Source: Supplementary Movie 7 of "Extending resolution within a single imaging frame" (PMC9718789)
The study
The authors present Mean-Shift Super Resolution (MSSR), a computational method for processing fluorescence images, and try it on many samples, including living mouse sperm undergoing acrosomal exocytosis, in which the acrosome, a vesicle in the sperm head, fuses with the plasma membrane.

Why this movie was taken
It is a small field from live imaging of a CD1 mouse sperm, incubated in capacitating medium and held on a concanavalin-A-coated coverslip. The methods given do not name an inducer of exocytosis. Magenta is FM4-64, a dye that fluoresces when bound to membranes; green is SiR-actin, which labels F-actin. One panel, both colours overlaid. Each frame combines 100 images of the same scene, processed with MSSR and averaged (t-MSSR), so it is not a raw image. Frames are 30 s apart; the printed clock runs from 00:30 to 19:00 min. Scale bar 1 µm.

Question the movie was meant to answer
How do the membrane and F-actin signals at the sperm head behave over time, in position and brightness, during the recording?

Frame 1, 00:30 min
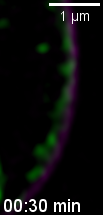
The edge of this sperm head is where a single large secretory vesicle, the acrosome, lies just beneath the plasma membrane. In exocytosis the outer acrosomal membrane fuses with the plasma membrane at many points, releasing enzymes and exposing membrane needed for later interaction with the egg. Other work shows that F-actin builds up in the head during capacitation, and it is thought both to hold the two membranes apart and to scaffold the fusion machinery, so it must be remodelled before or during fusion. FM4-64 enters cells poorly and mainly marks accessible membrane. Opening fusion pores should let it reach acrosomal membranes and brighten, so the recording can ask whether membrane and actin signals change together.

At this point the head looks intact at its margin: FM4-64 traces one thin, dim, continuous contour, with no bright site suggesting fusion. SiR-actin marks a discontinuous layer on its cytoplasmic side, with patches touching the membrane or reaching a few hundred nanometres inward, plus an isolated focus deeper in the head. Some of this F-actin probably occupies the narrow space between plasma membrane and acrosome, although the acrosomal membrane itself is not resolved. MSSR may exaggerate the patchiness. The state looks pre-fusion, but one frame cannot establish that.

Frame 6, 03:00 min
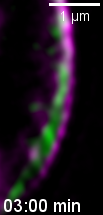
FM4-64 is now reaching or binding far more membrane at this sperm head, as expected if the acrosome has begun to fuse. The contour is still dim at 01:00, brightens by 01:30 and is strong by 02:00, most of all along its upper stretch; after that it roughly holds. Weaker signal also appears inside the margin, with a persistent inner focus beside F-actin from about 02:00. No pore or vesiculation is resolved, however, and in the paper's wider view of the same sperm (Movie 6) the ventral edge, hook and midpiece brighten in the same steps. Dye loading over the whole cell, or loss of membrane integrity, is therefore as good an explanation as local fusion.

F-actin increases as well as reorganising. At 01:00 its patches still reach inward; by 03:00 most lies in a longer, more continuous band about 0.1–0.15 µm inside the membrane, and total SiR-actin signal has risen about 2.5-fold. Actin under the brightest upper membrane fluctuates, with a slight drop at 02:00, but is stronger at 03:00 than before, so no lasting local clearance accompanies this FM4-64 rise. Recruitment of filaments is likely; better SiR-actin entry could contribute.

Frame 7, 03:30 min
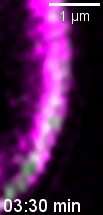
FM4-64 now floods the membranes along this head margin, probably because the acrosome has opened. Within one 30 s step its signal jumps at least threefold and spreads inward, turning a thin contour into a band roughly 0.6 µm wide whose brightest core is broadest at the upper end. The strongest new signal lies on the cytoplasmic side of the plasma membrane, where F-actin and dim interior were before. This fits dye reaching acrosomal membranes through fusion pores. It is not specific to the acrosome, though: in the wider view of the same sperm (Movie 6) the ventral edge, hook, nuclear area and midpiece brighten in the same step. In other mouse sperm, midpiece FM4-64 also rises after exocytosis, and the dye alone identifies neither exocytosis nor cell death with certainty (PMC11560130).

F-actin is not lost as the dye enters; it is partly hidden under the brighter membrane signal. SiR-actin rises by more than half here and broadens into a nearly continuous band whose crest moves about 0.1–0.2 µm deeper, so filaments spread or shift inward while dye enters. The order within this step is unknown. The whole sperm also shifts by less than 0.1 µm, so a small tilt or refocus could contribute to the inward move and to the rise in both signals.

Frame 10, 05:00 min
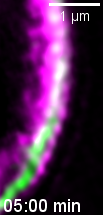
F-actin keeps building up at the sperm head margin while FM4-64 labelling stays high and nearly constant. SiR-actin gains roughly 10% in each 30 s step from 03:30 to 05:00, all along the margin, so this is a steady continuation of the earlier rise. The broad actin band sharpens at the same time: by 05:00 it is a strong, continuous cable, most conspicuous in the lower stretch toward the hook, where less FM4-64 overlies it.

In that lower stretch the cable lies just inside a thin outer FM4-64 contour, with membrane signal on its inner side too, as expected for actin between plasma and acrosomal membranes. The two membrane lines become distinguishable here, about 0.2 µm apart, with the weakest FM4-64 between them where actin is most continuous. Filaments there may be limiting fusion, or fusion may simply have spread less.

New polymerisation or bundling is probable, but better SiR-actin entry, refocusing or MSSR intensity scaling could contribute. The persistent FM4-64 band argues against a momentary focus artefact, yet still does not prove fusion.

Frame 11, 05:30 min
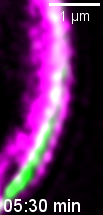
Dye-accessible membrane now extends into the lower, actin-rich stretch of the head. In this one step FM4-64 brightens strongly along the inner side of the F-actin cable, and the dim membrane patches about 0.3–0.4 µm deeper become a bright, nearly continuous strip that joins the band above. The thin outer contour changes much less, so the gain is mainly on the acrosomal side of the actin, not a uniform rise in plasma-membrane staining.

The cable itself persists and reaches its strongest so far. Its inner face now overlaps FM4-64, while its outer face stays actin-rich and membrane-poor, which supports a filament layer between plasma membrane and acrosome. My earlier suggestion that continuous actin limits fusion here is weakened: it did not keep dye from the membrane beneath. Still, dye could have spread through the acrosomal lumen from pores higher up, without local fusion. Unlike the earlier steps, this one is concentrated in the acrosomal region: in the wider view of the sperm, the midpiece and nuclear area do not brighten with it. General permeabilisation is therefore a weaker explanation here, although a small focus change remains possible.

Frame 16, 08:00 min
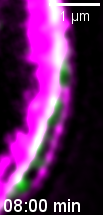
The dye-accessible compartment finishes filling quickly, while the F-actin beside it is remodelled more slowly. By 06:00 FM4-64 fills much of the patchy region on the inner side of the head margin, and thereafter it roughly plateaus, consistent with dye saturating acrosomal membranes already opened to the outside. A small membrane-poor pocket persists low in the head, perhaps unlabelled lumen or cytoplasm.

The main actin strand stays continuous along the outer edge of the inner FM4-64 band. It is the membrane-poor outer face of the cable that thins and breaks into foci between 06:00 and 08:00, leaving dark gaps beneath the outer contour. A separate patch higher up is strongest at 06:30–07:00 and persists more weakly. Total SiR-actin falls only slightly, so filaments have probably disassembled locally or condensed against the inner membrane.

As that side clears, the layers become more distinct: the space between inner band and outer contour widens to about 0.25 µm in the lower stretch. Plasma membrane has apparently not been shed here as a sheet. The contour is beaded, and its beads keep the same positions from 06:00 onward, so it is probably uneven or perforated rather than merely noisy, though MSSR may sharpen the beads.

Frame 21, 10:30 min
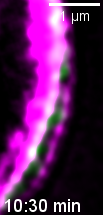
F-actin now shows a net decline beside an opened membrane compartment that changes only slowly. Total SiR-actin falls by about a quarter between 08:00 and 10:30, both in the gap between the membranes and, later, along the inner band, where the strand weakens but stays continuous. The FM4-64 band and the separate outer contour hold their positions, so no sheet of plasma membrane is visibly shed. The band does thin from its deep side, especially low on the head, and the deepest patches and outer contour dim by roughly a tenth. Slow membrane loss, bleaching or a slight tilt could explain this.

The actin focus low in the gap fades from 08:00 and is nearly gone by 10:00, whereas the higher patch persists. Between them, foci reappear and shift against the inner membrane, and by 10:30 some extend toward the outer contour. This suggests local disassembly with some regrowth or filament rearrangement, on top of the overall loss. The finest frame-to-frame beading of actin may be MSSR noise.

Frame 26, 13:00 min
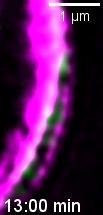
The membranes have settled, while F-actin keeps changing in local patches along the gap between them. The broad FM4-64 band and the outer contour stay separate, with no new dye entry or visible shedding of plasma membrane. The deep lower membrane patch dims mainly by 11:00 and then only fluctuates, so the compartment is not progressively emptying.

The clearest actin change is low on the head. A strong SiR-actin focus overlapping the inner membrane, with filaments beside it in the gap, persists to 11:30, is weaker afterwards, and by 13:00 that part of the gap is nearly clear. About 0.4 µm farther down, another patch strengthens at 12:30 and remains. Local disassembly with assembly elsewhere is likely, though sliding filaments could look similar. The drop at 12:00 alone is poor evidence: SiR-actin falls by about a fifth over most of the sperm in that frame and recovers at 12:30, which points to imaging rather than filaments. A continuous actin strand remains along the inner membrane, and the upper patch persists throughout, brightest at 12:30. Thin actin links across the gap come and go between frames, so they are not secure evidence of tethers.

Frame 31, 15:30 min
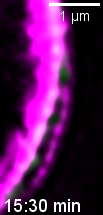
F-actin is now thinning through most of the gap between the outer contour and the inner membrane band, while the opened membrane compartment barely changes. Gap signal drops by about 40% between 13:00 and 15:30. The low patch that I described as persisting weakens at 13:30 and is gone by 14:00, so it was another short-lived assembly. The middle patch lasts to 15:00, then dims. The upper patch survives at about half its brightness and stays at the same site within about 0.1–0.15 µm, which still fits a local anchoring site.

Actin against the inner membrane is more durable than actin in the gap: a strand along the outer edge of the FM4-64 band remains continuous and loses only about a sixth of its signal. Filaments there may be stabilised by contact with the membrane. Net depolymerisation in the gap is probable, though SiR-actin bleaching could add to the decline.

The outer membrane contour stays separate even where gap actin is lost, so a dense filament layer is not visibly needed to keep the membranes apart. Local clearance also brings no visible new fusion or shedding.

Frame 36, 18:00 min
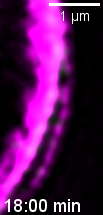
F-actin fades from the gap along this part of the sperm head, while a thinner strand stays on the inner membrane and the opened membrane compartment remains in place. The upper patch, the most durable site in the gap so far, drops sharply by 16:00 and then lingers as a faint trace. The low focus on the inner membrane strengthens briefly at 16:00, shrinks at 16:30 and has left that spot by 17:00; the middle patch nearly vanishes at 17:00, returns weakly at 17:30 and dims again. The strand along the inner FM4-64 band loses about a third of its signal but is still traceable along its length.

Some filaments are therefore probably still turning over or sliding, but with less and less net assembly. Because the decline now affects nearly every site here, SiR-actin bleaching is a stronger alternative than during the earlier, patch-by-patch losses. It is not uniform over the cell, however: in the wider view the midpiece and a focus at the rear of the head stay bright, although their display is partly saturated. Faint gap foci this close to background are poor evidence of new assembly.

The FM4-64 band and outer contour remain separated by a similar gap, so actin loss is still not followed by visible fusion, collapse or shedding.

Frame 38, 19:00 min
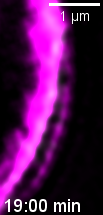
The sperm head ends the recording with an opened, dye-filled membrane compartment and a reduced layer of F-actin lying against it. The broad FM4-64 band and the outer contour stay separate, with no visible new fusion or shedding as a sheet. The outer contour and the deep lower patch are a little dimmer by 19:00, but both have fluctuated before. The contour's beads still sit where they did many minutes earlier, as expected for a stable, uneven or perforated membrane rather than vesicles being released.

SiR-actin in the gap is close to background, with faint foci that come and go. A thin strand nevertheless follows the outer edge of the FM4-64 band along its whole length. Bleed-through from FM4-64 is unlikely to account for all of it, because other parts of the band with equally saturated dye signal show almost no SiR-actin. The strand is therefore probably residual F-actin on the exposed membrane.

Overall, FM4-64 rose in abrupt steps by about 06:00 and then held or declined slowly. F-actin rose with it, without a dip at dye entry, peaked around 05:30, then turned over locally and fell to about a third of its peak, still roughly twice its starting signal. That fits exocytosis accompanied by actin assembly and followed by net disassembly, without proving that either caused the other.

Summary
The acrosome is a large secretory vesicle beneath the sperm head's plasma membrane. When it fuses, pores should let FM4-64 reach its membranes. Other work suggests that F-actin both separates the two membranes and helps organise fusion, and is dispersed before exocytosis (PMC10707520).

At 00:30 the head had one dim membrane contour lined inside by patchy F-actin. FM4-64 brightened at 01:30–02:00, then jumped at 03:30 and spread inward as a broad band, probably because dye entered the opened acrosome. F-actin did not dip in that step: SiR-actin rose by more than half, spread inward, and built up to a continuous cable by 05:00–05:30 between a thin outer contour and inner membrane. Dye strongly labelled the lower inner membrane at 05:30. FM4-64 was highest at 06:00–06:30, then roughly held while the inner band thinned slowly.

The outer side of the cable broke into foci by 08:00. These turned over locally, thinned by 15:30 and were nearly gone from the gap at 19:00, but a thinner actin strand stayed on the inner membrane. Both membrane layers stayed in place. Net actin disassembly after exocytosis is likely, but bleaching could contribute, and general permeabilisation could explain much of the early dye entry.

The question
The movie answers this clearly for the overall pattern and only partly for what caused it. FM4-64 changes from a dim contour (00:30) to a broad inner band plus a separate outer contour (05:00, 08:00), rising mainly at 01:30–02:00, 03:30 and 05:30–06:00, then holding or declining slowly to 19:00. The outer contour is beaded at fixed positions, and the space beneath it widens from about 0.2 µm (05:30) to 0.25–0.3 µm in the lower stretch. F-actin starts patchy on the cytoplasmic side, rises more than fivefold to a peak at 05:30, and falls to about a third of that peak, still roughly twice its starting signal. It is lost first from the gap and last from the inner membrane. The two signals therefore rise together and separate only later, when actin falls while membrane labelling stays. Fusion pores are unresolved, the 30 s steps hide the order at 03:30, FM4-64 is saturated in the display from 03:30, and processed intensities are not a direct measure of amount. This is also one field of one cell, without a control.

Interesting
First, F-actin increases through the main dye entry (03:00–05:30) instead of clearing first, as a simple barrier model predicts. It may stabilise the opened compartment or regulate further fusion. The signal rise is secure; new polymerisation is less so, since SiR-actin entry could change or the cell could tilt. Test with another actin reporter, faster imaging and acute Arp2/3 or formin inhibition.

Second, the outer contour stays separate, with beads at fixed places, after the actin in the gap is nearly lost (15:30–19:00). It may be a perforated plasma membrane held by other tethers, or concanavalin A adhesion may limit shedding. The separation and the stable beads are clear; the identity of each layer is uncertain. Test with separate plasma-membrane and acrosomal-membrane markers, electron microscopy and a different immobilisation method.

Third, the early dye steps (01:30–02:00, 03:30) also occur in the midpiece and ventral edge in the wider view of this sperm, whereas the 05:30–06:00 step is concentrated in the acrosomal region. The early steps could be loading or a whole-cell change that accompanies exocytosis, since midpiece FM4-64 rises after exocytosis in other mouse sperm (PMC11560130); the later one fits acrosomal membrane becoming accessible toward the hook. The sequence is moderately secure; the mechanism is a guess. Test with an acrosomal-content reporter, a viability dye and faster volumetric imaging.

